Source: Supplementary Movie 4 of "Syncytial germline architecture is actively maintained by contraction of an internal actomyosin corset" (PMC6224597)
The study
The authors examine the mechanics of the syncytial germline of adult C. elegans hermaphrodites, in which germ cells sit around the edge of a tubular gonad and open through "rachis bridges" into a shared central cytoplasm, the rachis. They use laser cuts, genetic and drug perturbations and modelling.

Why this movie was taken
It belongs to the laser-cutting experiments in gonads without a stated perturbation. A UV laser pulse was aimed at one point on the rachis bridge of a single cell in levamisole-immobilised worms. Left panel: distal end of the gonad; right panel: proximal end. Green is GFP::ANI-2 (anillin-2, marks the rachis surface); magenta is mCherry::PH (marks membranes). Confocal mid-plane view, 1 frame per second; printed clock 0 to 49 s. Scale bar 5 µm. The methods mention imaging for 5 s before cutting, but the exact frame of the cut in this file is not stated.

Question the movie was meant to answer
What, if anything, happens to the rachis surface and neighbouring membranes after a point cut, and how do the two ends of the gonad compare?

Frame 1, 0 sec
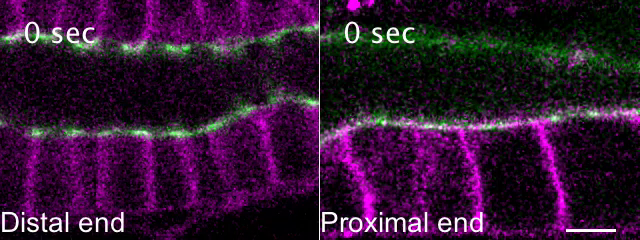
The adult gonad is a tube of germ cells standing side by side, each with its inner end open through a rachis bridge into a shared cytoplasmic core, the rachis. ANI-2 lines the rachis surface and the rims of these openings, and the PH probe, which binds a plasma-membrane phosphoinositide, also outlines the partitions between neighbouring cells. Earlier work shows that the bridges persist as stable openings through which cytoplasm flows to growing oocytes, and that ANI-2 and actomyosin help to maintain them. The point cut asks whether this lining carries tension: a taut surface should spring apart and drag the attached partitions with it, while a slack one should barely move.

Both regions look intact, with no gap that reads as a wound. In the distal gonad the lining runs along both sides of the rachis, and ANI-2 is patchy, with dense stretches separated by weaker ones that may be bridge openings. Partitions meet it every 3 to 5 µm or so. In the proximal gonad the near lining is smoother and more even, and the cells are mostly wider, as expected where germ cells enlarge; the far lining is diffuse, probably because it lies out of focus. Smoothness suggests tension, but only recoil can test it.

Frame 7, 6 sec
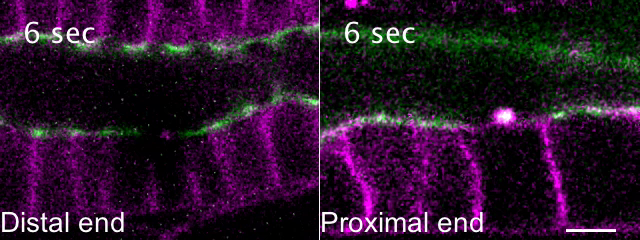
The proximal bridge is cut between 2 and 3 s, and its ANI-2 lining opens at once. The gap is about 2.5 to 3 µm wide when first seen, and 7 to 8 µm, roughly the full width of the cell, within another one to two seconds. The tissue itself moves much less. The inner ends of both bordering partitions step outward by 0.2 to 0.3 µm at 4 s, and an ANI-2 patch just beyond one of them moves about 0.4 µm. This small outward step supports tension in the lining, but most of the dark gap must be ANI-2 that was bleached or destroyed. PH signal also dims around the wound and is recovering by 6 s, and from 5 s a faint PH line runs on both sides of the wound at the height of the old lining, suggesting that membrane remains or has returned. The round body bright in both channels since 4 s is probably laser-damaged, autofluorescent material.

The distal lining is cut only at 6 s, leaving a gap of about 4 µm. Neighbouring partitions fade without clearly moving, so distal tension cannot yet be judged, and the two ends should be compared by time since cutting.

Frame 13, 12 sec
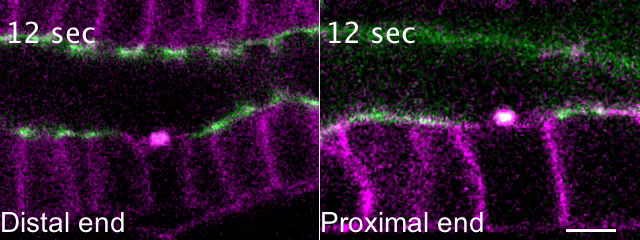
The cut distal lining is recoiling, and it pulls its neighbours with it. Intact ANI-2 patches on the two flanks of the wound, 10.9 µm apart before the cut, are 11.6 µm apart at 7 s and 12.2 µm at 12 s, while the far lining keeps its spacing. The flanks separate fastest in the first two seconds and then more slowly, as expected when released tension is resisted by viscous drag. The cut cell's own partitions part less, from 3.8 to about 4.2 µm. The ANI-2 gap grows from about 4 to about 7 µm, much more than the flanks move, so most of it is bleached or destroyed ANI-2 and not retracted lining. The partitions partly regain PH signal from 7 to 8 s, and faint PH lines beside the new bright body suggest that membrane remains or is returning without ANI-2.

The sudden shift at 12 s also carries the far lining, so it is largely whole-gonad movement.

The proximal partitions hold the half-micrometre of extra spacing gained at the cut, without steady creep. ANI-2 does not refill either gap, but this says little about repair: in the study's bleach-only movie, ANI-2 on a rachis bridge regains only about a twentieth of its signal within a minute.

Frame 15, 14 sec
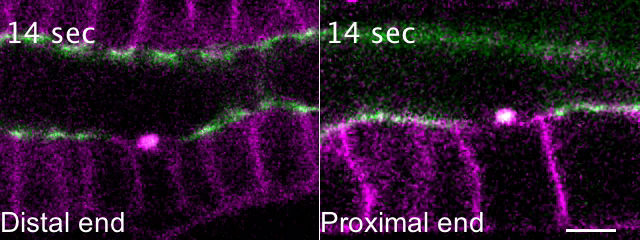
The distal lining is still recoiling about 8 s after its cut. Its flanking ANI-2 patches move from 12.2 to 12.5 µm apart between 12 and 14 s, while the cut cell's partitions stay near 4.2 µm apart. Lining, partitions and damaged body also shift together by about 1 µm, together with the far lining, so this part is movement of the whole gonad. The inner end of one partition of the cut cell now bends away from the wound toward the retracted ANI-2 edge, as a junction would if its cut side had let go while the uncut lining still pulled.

The proximal gonad has nearly stopped moving 11 to 12 s after its cut. Its bordering partitions flicker by about a third of a micrometre from frame to frame around a spacing of 8.5 to 9 µm, with no lasting inward or outward step. PH-positive membrane lies across the gap where ANI-2 is absent, so some membrane persists or has resealed even though the ANI-2 lining stays dark.

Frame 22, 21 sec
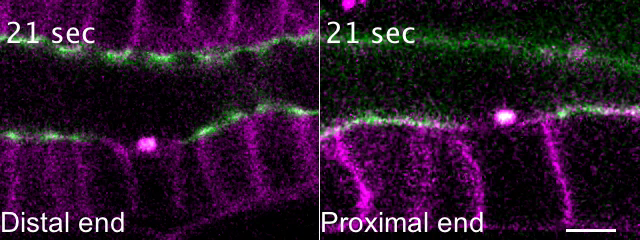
The distal wound keeps opening slowly about 15 s after the cut. The flanking ANI-2 patches separate from 12.5 to about 13.0 µm between 14 and 21 s, at under 0.1 µm per second, and the ANI-2 edges spread to between 8 and 9.5 µm. The retracting lining crowds the neighbouring cells: the two nearest ANI-2 patches on one flank, 3.3 µm apart before the cut, are now about 2.3 µm apart. The cut cell's partitions are being drawn apart too, from 3.8 µm before the cut to about 4.4 µm. One of them curves more strongly away from the wound toward the ANI-2 edge, and its inner end has moved a few tenths of a micrometre farther from the damaged body. This is new movement, and it suggests that the uncut lining pulls on the partition through surviving membrane. The other partition's inner end leans faintly the opposite way.

The proximal gonad is steady, with its bordering partitions 8.5 to 9 µm apart. A thin PH line now lies on both sides of the damaged body at the height of the old lining, brighter on one side, so membrane spans most of the opening as a surviving bridge or a resealed sheet.

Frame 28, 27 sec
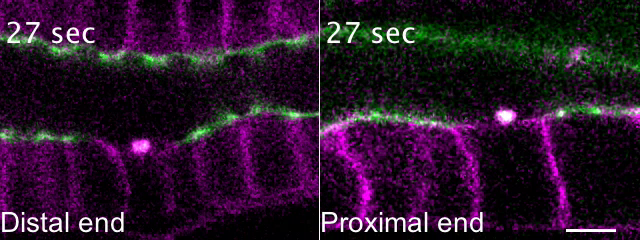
The distal lining is nearing mechanical balance about 21 s after its cut. The flanking ANI-2 patches separate only from about 13.0 to 13.2 µm between 21 and 27 s, and the clear ANI-2 edges stand 9 to 10 µm apart. The cut cell's partitions are now about 4.5 µm apart. The distal lining, partitions and damaged body also shift together by a little over half a micrometre, which is movement of the gonad and not renewed recoil. Within this movement the wound site has settled about half a micrometre toward the cell base compared with the lining on either side. Other work describes the rachis corset as contracting inward against an outward pull from the germ-cell membranes (PMC10112912), so a severed corset would probably let the partitions pull the site outward in this way.

In the proximal gonad, a faint PH line still lies on both sides of the damaged body and nearly joins the two bordering partitions, at the height of the old lining. Membrane therefore spans the opening without its ANI-2 lining. One possibility is that the cortical lining carries much of the tension and was severed, while the membrane beneath largely persisted or quickly closed.

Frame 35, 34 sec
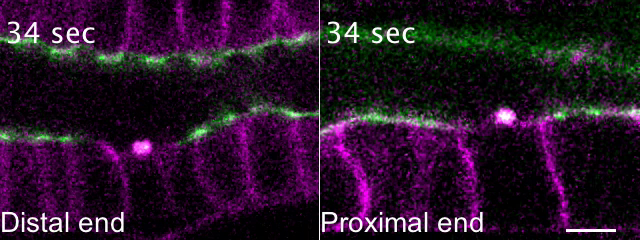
The distal recoil has almost ended about 28 s after the cut. The flanking ANI-2 patches separate by only 0.1 to 0.2 µm between 27 and 34 s, at about 0.02 µm per second, and the inner end of the curved partition still edges slightly away from the damaged body. The opening therefore ran down over tens of seconds, as a stretched, viscous material relaxes, and was not over within the first two. The proximal partitions move no more than frame-to-frame flicker. No flank moves back toward its wound, so contractile closure is not visible at either end. In another large cell, the early *Drosophila* embryo, an actomyosin ring takes about 30 s to assemble and about 10 min to close a wound (PMC9497110), so later repair remains possible.

In the proximal gonad, PH-positive membrane persists on both sides of the damaged body, fainter toward one partition and sometimes lost in the noise of single frames. The damaged bodies also hold their positions beside the open rachis, where free debris might drift, so they are probably attached to residual membrane or cortex.

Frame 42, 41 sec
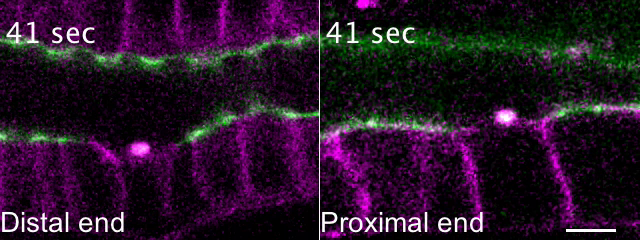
The cut linings are nearly settled, about 35 s after the distal cut and 38 to 39 s after the proximal one. The proximal gonad tilts between 35 and 36 s and then stays tilted. The lining on one side of the wound drops by a little over half a micrometre while the other rises slightly, and the out-of-focus far lining tilts the same way. The two bordering partitions keep their spacing of about 8.5 µm at their inner ends, so this is the organ shifting in the worm, probably with a small focus change, and not renewed recoil. The damaged body keeps its place between the two sides, consistent with attachment.

In the distal gonad, the flanking ANI-2 patches gain only about 0.1 µm of spacing, but the inner end of one cut-cell partition creeps another fifth of a micrometre or so away from the damaged body and now reaches almost to the retracted ANI-2 edge as a PH strand. A surviving membrane tether, still pulled by the uncut lining, would explain this. The other partition leans more faintly toward its own edge. ANI-2 has not returned at either end. The proximal PH line persists on both sides of the body, though one optical section cannot show whether the membrane is fully closed.

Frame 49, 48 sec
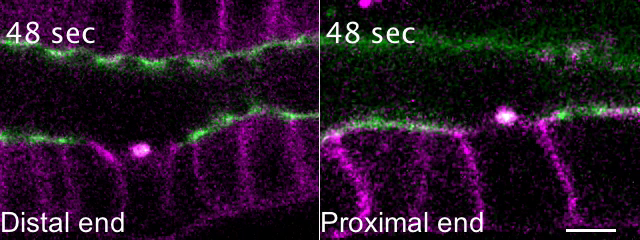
The distal and proximal linings stay open about 42 s and 45 to 46 s after their cuts, and what motion remains is slight. The distal flanking ANI-2 patches are now about 13.6 µm apart, 2.7 µm more than before the cut, and about half of that came in the first six seconds. The changes in proximal partition tilt do not exceed flicker.

In the distal gonad, both partitions of the cut cell splay away from the wound toward the retracted ANI-2 edges, the second most clearly at 47 to 48 s, when its PH-positive inner end sits nearly 1 µm outward of its deeper part. The uncut lining probably still pulls on both through membrane. The proximal PH line beside the damaged body persists on both sides, which favours membrane spanning that wound.

Fast opening that slows and then nearly stops suggests that the lining carries tension at both ends. The ANI-2 gaps, 9 to 10 µm distally and 7 to 9 µm proximally, are much wider than the tissue displacement, because ANI-2 was also bleached or destroyed. The cut cell's partitions have parted by about 1 µm distally and half a micrometre proximally. With one cut per region and few early frames, this movie cannot rank their tensions.

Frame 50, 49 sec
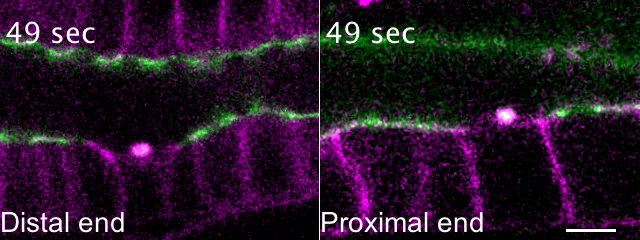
The severed rachis linings end the movie still open and nearly settled, about 43 s after the distal cut and 46 to 47 s after the proximal one. Neither pair of flanks moves measurably in this last second. The outer parts of the proximal partitions beside the wound lean slightly less, by a third to half a micrometre, while their inner ends hold their spacing, so this is flicker and not further recoil.

In the distal gonad, the first partition still curves toward its retracted ANI-2 edge. The inner end of the second is harder to see in this frame, but a PH haze still leads toward its edge, so a lapse in weak signal is more likely than a released tether. In the proximal gonad, PH signal links the damaged body clearly to the nearer partition and only faintly to the other, as it has in most frames. No ANI-2 has refilled either gap, but bleached rachis proteins return slowly: CYK-4 on the rachis showed no detectable recovery in 5 min (PMC6056237). The dark gaps therefore do not show that repair has failed. The stronger evidence is that the flanks have not drawn back together, so any actomyosin-driven closure must be slower than this recording or was prevented by the damage.

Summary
Germ cells stand around a shared cytoplasmic core, the rachis, and open into it through bridges rimmed with ANI-2. Earlier work shows that ANI-2 and actomyosin help keep these openings stable while cytoplasm flows to growing oocytes. Both linings were intact at 0 s. The proximal lining was cut between 2 and 3 s and its ANI-2 gap spread to about the width of one cell within one to two seconds. The distal lining was cut at about 6 s; its ANI-2 gap read 4 µm at first, about 7 µm by 11 s and 9 to 10 µm from 27 s. Real tissue movement was smaller. Distal ANI-2 patches flanking the wound moved from 10.9 to about 13.6 µm apart, fast at first and then slowing with a relaxation time of roughly 10 s, while the far lining kept its spacing to within a quarter of a micrometre. The proximal partitions stepped apart by about half a micrometre at the cut. Recoil that slows in this way fits a tense lining held back by drag, the uncut lining and attached membranes. The joint shifts at 12–14, 24–27 and 35–36 s were mostly whole-gonad movement.

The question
The movie answers this partly. A point cut makes the rachis lining recoil and drags neighbouring membranes outward. Distally the cut cell's partitions part from 3.8 to about 4.8 µm, their inner ends splay toward the retracted edges (from about 14 s to 49 s), and the next cell on one side is squeezed. Proximally the bordering partitions go from about 8.0 to 8.5 µm apart within a second or two, with little later change. This supports tension at both ends. The ANI-2 gaps greatly exceed these displacements, so most of each gap is bleached or destroyed ANI-2. In this pair the distal gonad moved more, but with one cut per region and few early frames the movie cannot rank the tensions.

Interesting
First, faint PH-positive membrane lies on both sides of the proximal damaged body from about 5 s to the end, at the height of the old lining, where ANI-2 is missing. The cortical lining may have been severed while membrane survived or resealed. I am fairly sure that membrane is there, but one optical section cannot show full closure. An actin or myosin marker and a dye-leak test would help.

Second, the distal partitions bend toward the retracted ANI-2 edges, one strongly, and the wound site settles about half a micrometre toward the cell base relative to the lining on either side. The lining may still pull through surviving membrane while the partitions, no longer opposed by the corset, pull outward. The bending is clear, the mechanism a guess. Cutting the curved segment should let it straighten.

Third, ANI-2 does not refill either wound for more than 40 s, but this is weak evidence about repair. In the study's bleach-only movie ANI-2 regains only about a twentieth of its signal in a minute, and bleached CYK-4 on the rachis showed no recovery in 5 min (PMC6056237). The better sign is that the flanks never move back. Minutes-long imaging of myosin, at graded laser power, would test whether closure is slow, absent or blocked by damage.

